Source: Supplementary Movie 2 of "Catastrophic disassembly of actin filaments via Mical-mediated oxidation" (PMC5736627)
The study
The authors use purified proteins, single-filament TIRF microscopy, cryoEM and crystallography to ask how oxidation of actin by Mical, on methionines 44 and 47, affects the structure and dynamics of filaments.

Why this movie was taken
It shows Mical-oxidized filaments in buffer without free actin monomers; Supplementary Movie 1 is the counterpart with unoxidized actin. There are no cells. Rabbit skeletal muscle actin, oxidized by Mical, was polymerized in a flow chamber and aged on the slide for at least 45 min, then unpolymerized monomers were washed out with imaging buffer containing ATP and methyl cellulose. Filaments are not tethered to the Pluronic-coated surface. About 15% of the actin carries Alexa488, so filaments appear white on black in this single-panel TIRF view. The printed clock runs from 0 to 340 s over 35 frames, about 10 s apart; playback is 3 frames per second. Scale bar 10 µm.

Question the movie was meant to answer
How do the number, length and shape of Mical-oxidized filaments behave over time once free monomers are removed?

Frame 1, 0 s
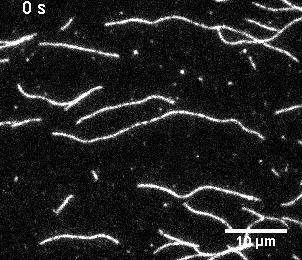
These are Mical-oxidized actin filaments, polar two-stranded helices whose subunits are held together partly by the D-loop of each actin gripping its neighbour. Mical's targets, Met44 and Met47, lie in that loop, so oxidation alters a key contact between subunits. Normally a filament keeps its length by exchanging subunits with the monomer pool, mostly at its barbed end. With the pool washed away, loss is no longer balanced by addition. After at least 45 minutes of ageing, most subunits should have hydrolysed their ATP and released phosphate, so these are probably ADP filaments; the ATP in the buffer does not recharge subunits inside a filament.

For now the filaments are largely intact. Oxidized actin has clearly polymerized, since many filaments run continuously for 10 µm or more and the longest for about 35 µm, with no obvious gaps. They bend gently, as semiflexible polymers held near the surface by methyl cellulose do, and some cross or lie side by side. A few pieces of 1–4 µm could be short filaments or earlier breakage products; one frame cannot say. The test is how they lose subunits: shortening from the ends would leave the interior whole, while severing would open gaps mid-filament.

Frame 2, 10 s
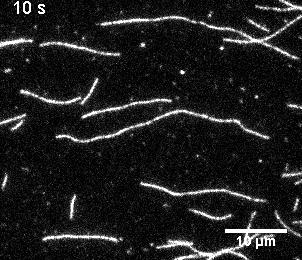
Several oxidized filaments are losing actin while neighbours hold together, so disassembly has begun but is uneven. The longest filament stays near 35 µm and the 20 and 13 µm ones merely flex, so oxidation and lack of monomers do not dissolve every filament at once. The roughly 17 µm filament above the longest one loses over 2 µm, the curved one near the scale bar falls from about 8 to 7 µm, and a short oblique one near the top filament's right end from about 5.5 to 4 µm. At some 370 subunits per µm, that is 50–85 subunits per second, against roughly 5–10 known for unoxidized ADP barbed ends. Either weakened ends are unravelling unusually fast or terminal pieces broke off; two frames cannot decide.

No isolated filament opens a clear internal gap. The two filaments that overlapped at upper left have slid apart and now measure about 10 and 4.5 µm, less than their combined length before, so this pair is probably shortening too. Several 1–2.5 µm filaments disappear and others appear; untethered, they may simply drift, as one about 4 µm long only pivots without shortening.

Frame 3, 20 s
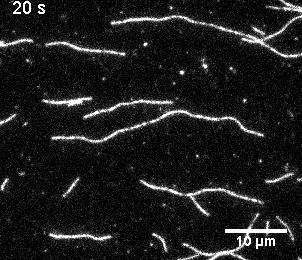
Several oxidized filaments lose length for a second interval at a similar pace, which already fits steady unravelling from an end at least as well as random loss of terminal pieces. The isolated one at lower left drops from about 12 to 9.5 µm, the curved one from about 7 to 4.5 µm, and the short oblique one at upper right from about 4 to 2 µm. At upper left, the roughly 10 µm filament and its 4.5 µm neighbour have drifted together; their joint outline spans only about 7.5 µm with a short overlap, so together they have lost roughly 4 µm, about 2 µm each if both are shortening. No gap was caught opening, so severing has no direct support. Altered D-loop contacts probably let subunits leave the ends unusually fast.

Loss is not universal. The filament just above the longest one, which shortened before, now holds at about 14.5 µm, and those of about 35, 20 and 13 µm keep their lengths, as does the pivoting 4 µm one. Several slide lengthwise about 1 µm, in different directions, as expected if methyl cellulose permits motion along the filament axis. The piece that seems to branch off the 20 µm filament is probably the curved one, drifted up against it.

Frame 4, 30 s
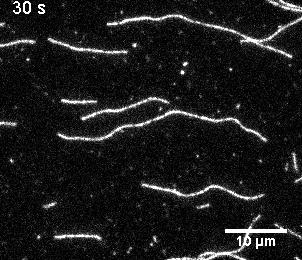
Rapid end loss is sustained in at least two oxidized filaments. The isolated filament at lower left falls from about 9.5 to 7 µm, after losing about 2.5 µm in the previous interval, some 85–95 subunits per second twice running. The curved filament is now only about 2 µm long and lies free of the 20 µm one, having lost 2–2.5 µm in each of the last two intervals. A rapidly unravelling end explains such repeated losses more simply than a new terminal break each time, though breaks remain possible.

The top filament's right end, which had reached the field border, has retracted more than its slight lengthwise slide accounts for, so it lost roughly 1 µm or more. At upper left, the pair has given way to a single filament of under 6 µm. The pivoting 4 µm filament has probably shrunk to about 2 µm, though drift makes its identity uncertain.

The 35, 20, 14.5 and 13 µm filaments keep their lengths. The apparent branch was a separate filament, as its departure leaves the 20 µm one whole. This suggests shared oxidation does not make every end unstable at once; disassembly probably switches on locally.

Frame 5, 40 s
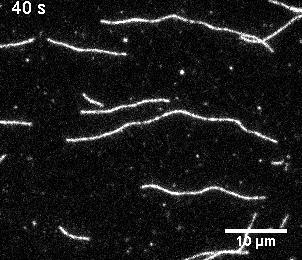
Several oxidized filaments are now shortening at nearly the same fast rate, which favours subunits streaming off an end over random breakage. The isolated lower-left filament loses about 2 µm for a third interval (about 12, 10, 7.5, then 5.5 µm), and the upper-left one drops from just under 6 to under 4 µm. The top filament slides about 1 µm lengthwise yet its right end retracts about 3 µm, a net loss near 2 µm. That is some 70–80 subunits per second in each. Terminal breaks would probably give more varied steps. Two pieces of about 2 µm vanish, as expected at this rate, though they may have drifted away.

The filaments of about 35, 20, 14.5 and 13 µm keep their lengths, and no internal gap opens. Each filament thus seems either stable or rapidly shortening, perhaps depending on whether its end has lost a protective state. The left-edge filament has slid into view, not grown.

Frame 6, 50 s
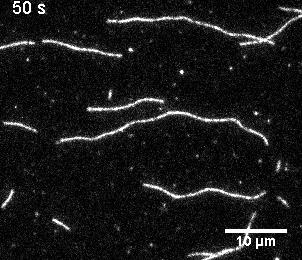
A filament that had been holding its length has now started rapid shortening, so the stable state of oxidized actin is not permanent. The filament above the longest one drops from about 14.5 to 12.5 µm after roughly 30 seconds without loss. It also shortened at the start, so it either paused and resumed or first lost a terminal piece. My stable-versus-shortening split should therefore be read as states that one filament can switch between. Because it may also have slid, which end is losing actin is unclear.

The lower-left filament falls from about 5.5 to 3 µm and the upper-left one from under 4 to about 1.5 µm. All three thus lose some 2 µm, or 70–90 subunits per second, whatever their length. That fits end disassembly; random severing should remove more from longer filaments. The 35, 20 and 13 µm filaments keep their lengths, the 35 and 13 µm ones while sliding. Two pieces at left drift into view. The top filament may have shortened slightly, but a crossing neighbour obscures its end.

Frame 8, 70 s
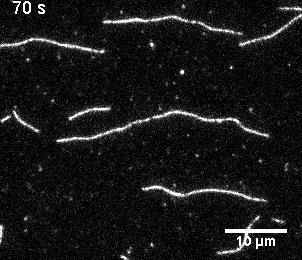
More long oxidized filaments are now clearly disassembling. The top one drops from about 27.5 to 25.5 to 22.5 µm, and now that its overlap with the crossing neighbour has cleared, most of the loss is visible at its right end. The filament above the longest one falls from about 12.5 to 9.5 to 6.5 µm while sliding left, roughly 100–115 subunits per second. The common 2 µm step I suggested was therefore too uniform, but continuous loss from an end still fits best.

The 13 µm filament at upper left has also switched. It first slides toward the left-edge filament without shortening, then its right end retracts about 2 µm while its left end moves less than 1 µm, so it loses about 1.5 µm. The two now form one continuous line. The join is no brighter than either filament, whereas true overlaps are, so they probably touch end to end; this is not evidence of annealing. The curved filament crossing the scale bar is probably shortening as well, to about 10 µm.

The lower-left and small upper-left filaments disappear. At 3 and 1.5 µm they could have run out of subunits, though drifting away remains possible. The 35 and 20 µm filaments keep their lengths, as does one of about 5.5 µm at left, so length alone does not set stability; the state of the end probably does.

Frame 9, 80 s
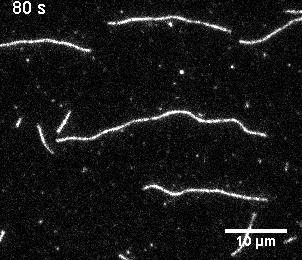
The fast-shortening oxidized filaments keep losing actin at an undiminished pace, as expected if an unstable end, once started, keeps unravelling. The filament above the longest one falls from about 6.5 to 3.5–4 µm while swinging round, a loss of roughly 110 subunits per second. It has thus lost length in four successive intervals. The top filament drops from about 22.5 to 20 µm, with most of the retraction again at its right end. The curved filament by the scale bar goes from about 10 to 7.5 µm, mainly at its lower end.

The filament abutting the left-edge one retracts another 2 µm at its right tip. Its uneven label pattern stays nearly in place meanwhile, so this is loss of actin at that tip rather than lengthwise sliding.

The 20 µm filament and the drifting one of about 5 µm are unchanged, and the 35 µm one loses at most about 0.5 µm, within measurement error. No internal gap opens. A short piece of about 1.5 µm drifts fully into view, so it is not a new fragment. Loss still seems to depend on the state of individual ends, probably the barbed ones, though polarity is not visible here.

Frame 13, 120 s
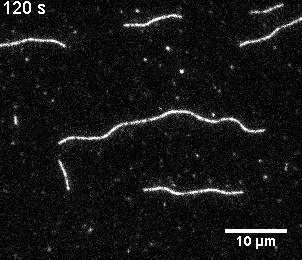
The 20 µm filament, stable for 100 s, has now switched to rapid disassembly. It holds its length until 100 s, then falls to about 18.5 and 16 µm, with its right end retracting while its left end and label pattern stay put. That is some 55–100 subunits per second from one end and the clearest evidence yet for a sudden end-specific transition, perhaps when a last stabilizing contact or cap is lost. A piece of under 3 µm touches that end just before; it is probably the remnant of the curved filament by the scale bar, which had shrunk to about 5 µm at 90 s. Coincidence is likely, and the piece is gone by 110 s.

The top filament has meanwhile shrunk steadily, from about 20 to 17, 14, 11.5 and 9.5 µm. The filament above the longest one falls from 4 to under 2 µm and then disappears, consistent with running to completion.

The filament abutting the left-edge one shortens from about 9 to 5 µm by 100 s, then holds there until 120 s. Its label pattern shows little movement, so this is probably a genuine pause of a fast end, not sliding.

The 35 and 5 µm filaments persist, and no internal gap opens. The piece at upper right slid into view.

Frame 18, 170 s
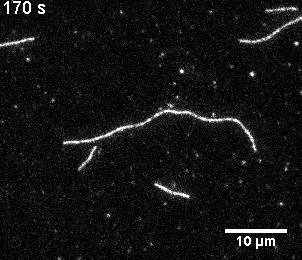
Rapid disassembly, once started, usually runs to completion even if it pauses, so the population is being culled filament by filament rather than trimmed evenly. The top oxidized filament shrinks from about 9.5 to 6, 4 and 2.5 µm, then is gone by 160 s, probably having run out of subunits. The former 20 µm filament falls from 16 to under 6 µm, some 75 subunits per second on average. Its right end does nearly all the retracting while its left end stays in place, then slides about 1 µm; the label pattern confirms loss at one end. Its last step is under 0.5 µm, so this end may be stalling.

The filament abutting the left-edge one resumes after its pause and is gone by 150 s. Retraction stops where the left-edge filament's own end lay before the two touched. That filament itself never shortened: one end ran to completion right up to a stable neighbour, which did not follow it. This argues against the two having annealed into one filament.

The 35 µm filament and the pivoting 5 µm one nearly keep their lengths, as does the roughly 5 µm piece at upper right. These oxidized filaments survive in the same monomer-free buffer with no internal gap, so oxidation probably makes loss fast once an end destabilizes, without fixing when that happens.

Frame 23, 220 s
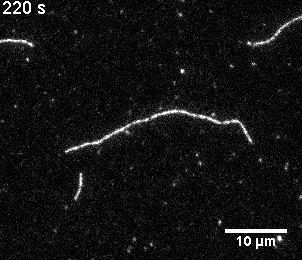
The former 20 µm oxidized filament pauses, then resumes rapid disassembly, the second filament here in which an unravelling end restabilizes for a time. It holds near 5.5 µm from 170 to 190 s while sliding lengthwise, then shrinks to about 4 and 1.5 µm and is gone by 220 s, losing some 50–90 subunits per second before it probably ran out. The cause is not visible; perhaps a few subunits with better contacts, or a passing surface interaction, briefly held the end.

The upper-right piece shortens to about 2.5–3 µm by 190 s, then disappears, through disassembly or by leaving the field. The tip of the longer filament beside it retreats by 2–3 µm after 190 s, but its label pattern moves outward too, so sliding explains most of that. The pivoting filament erodes from about 4.5 to under 4 µm, and the left-edge one does not change.

The longest filament slips from about 35 to 33.5 µm without an internal gap, mostly at its right end in the final step. This is only a few subunits per second, a slow leak compared with the collapsing ends. Survival still does not follow length, which favours control at the ends.

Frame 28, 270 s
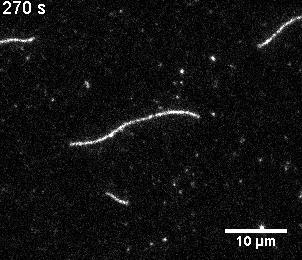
The longest oxidized filament, which nearly kept its length for more than 200 s, has now switched to rapid disassembly. It shrinks from about 33.5 to 31, 28.5, 27, 24.5 and 21.5 µm, averaging some 85 subunits per second, much the same rate as the shorter filaments. Its right end retracts through several micrometres while its left end only shifts by up to about 1 µm. The label pattern keeps its distance from the left end throughout, so subunits are streaming off the right end alone. This is more than ten times the slow loss that preceded it, so the change is a switch rather than gradual acceleration.

This filament offered the most sites for severing, some 12,000 subunits, yet shows no internal gap, which further favours end loss. Its long delay suggests a rare change at the end, such as losing a cap or a better-bonded terminal stretch.

The pivoting filament erodes only slightly, from under 4 to about 3.5 µm. The left-edge filament holds, and the upper-right one's small retreat could be sliding, since its other end is out of view.

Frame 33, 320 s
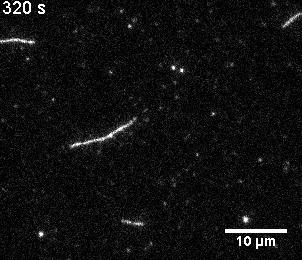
The longest oxidized filament keeps unravelling from one end, so even the most persistent one is now being lost. It falls from about 21.5 to 19, 18, 17, 15 and 11.5 µm, near 75 subunits per second on average, though steps range from 1 to over 3 µm. Its left end slides rightward by about 1.5 µm and then returns to where it began, and the label pattern moves with it, so essentially all the net loss is at the right end. No clear internal gap opens. A faint streak lies beyond the retreating tip at the end, but whether it is a shed fragment or background cannot be told.

The upper-right filament holds until 300 s, then its visible tip retreats about 2 µm in each of two intervals. That matches the disassembly rate and probably marks another late switch, although sliding remains possible with its other end hidden. The left-edge filament holds its length and the pivoting one stays near 3–3.5 µm, so a short filament is again outlasting most longer ones.

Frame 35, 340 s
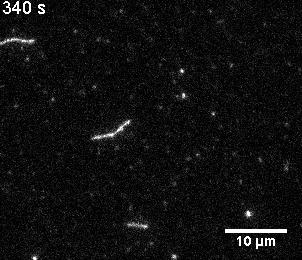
Disassembly of the longest oxidized filament continues without slowing: it falls from about 11.5 to 9.3 to 7 µm, again some 75–85 subunits per second. Its left end first moves inward about 3 µm while the right advances about 1 µm. The label pattern keeps its distance from the left end, so the filament slid lengthwise and lost actin at the right. The left end then stays put while the right retracts, again pointing to one dominant unstable end. The filament shows no internal gap.

The upper-right filament recedes and is gone by 340 s, through disassembly or by leaving the field. The left-edge filament holds, and the pivoting one, about 3 µm, at most erodes slowly.

Only three clear filaments remain. The oxidized population has mostly disappeared through unsynchronized switches from long stability to very fast end loss, resembling microtubule catastrophe. Weakened D-loop contacts probably allow this, but what triggers each switch is not visible, and attributing it to oxidation requires the unoxidized counterpart.

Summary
Actin filaments persist when subunit loss is balanced by addition or is slow. Mical oxidizes Met44 and Met47 in the D-loop, a key contact between neighbours, and here the monomer pool was also removed. At 0 s, some two dozen oxidized filaments or pieces were visible, the longest about 35 µm. Within the first 30 s several were already losing about 2 µm every 10 s. Others nearly kept their length and then switched abruptly: a 13 µm filament after 60 s, the 20 µm one after 100 s, the longest around 220 s. Once switched, filaments shortened at roughly 55–110 subunits per second, against about 6 for unoxidized ADP barbed ends in other work (PMC3181223, PMC5331220). Loss was mainly at one end wherever both ends could be followed. Two filaments paused and resumed, at 100–120 s and 170–190 s. By 340 s three clear filaments remained, the longest reduced to about 7 µm. The working picture is long metastability followed by catastrophe-like end disassembly; weakened D-loop contacts are its probable basis.

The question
Number falls from some two dozen to three, and total visible filament length by about 90%, although some untethered filaments may have drifted out. Length falls by unsynchronized, rapid shortening: compare 0, 30 and 80 s for the early losses, 100–170 s for the 20 µm filament, and 220–340 s for the longest. Shape stays that of a flexing, sliding filament; no internal gap was resolved, even at the sharp bend in the longest filament at 220 s. The movie therefore answers the question clearly for number and length, and partly for shape, since 10 s sampling could miss brief breaks. The unoxidized counterpart, imaged for the same time, loses only about 12% of its visible length, and its isolated 8–9 µm filaments do not measurably shorten. That makes oxidation the likely cause, rather than washout or illumination alone.

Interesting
1. Filaments with the same treatment switch at very different times, regardless of length. When the 13 µm filament ran out against the left-edge one, that neighbour did not follow. A rare event at one end, such as losing a better-bonded terminal stretch, could set the delay. The variability is clear; the cause is a guess. In other work, capping protein or a phosphate mimic abolishes the rapid phase, and ADP-phosphate filaments are less sensitive (PMC9982024), so loss of a terminal cap is a good candidate. Marking polarity and measuring many waiting times at different phosphate levels would test it.

2. Slow and fast loss coexist. The pivoting filament shrinks from about 5 µm at 70 s to 3 µm at 340 s, and the longest loses nearly 2 µm before its collapse, both near 3 subunits per second, while the 20 µm filament shows no such leak before it switches. A slow mode of about 2.6 subunits per second has been reported for oxidized filaments (PMC9982024). I am moderately sure, as drift and blur limit the measurement. The difference could lie in which end is losing subunits, or in nucleotide state. Marked ends on tethered filaments would test it.

3. The two pauses suggest that a fast end can restabilize. Photoinduced pauses, and pauses at surface anchors, are reported in other single-filament work with MICAL (PMC5331220); anchors are absent here, but passing surface contact is possible. Two pauses give modest confidence. Pause frequency could be compared across illumination doses, label fractions and surface coatings.

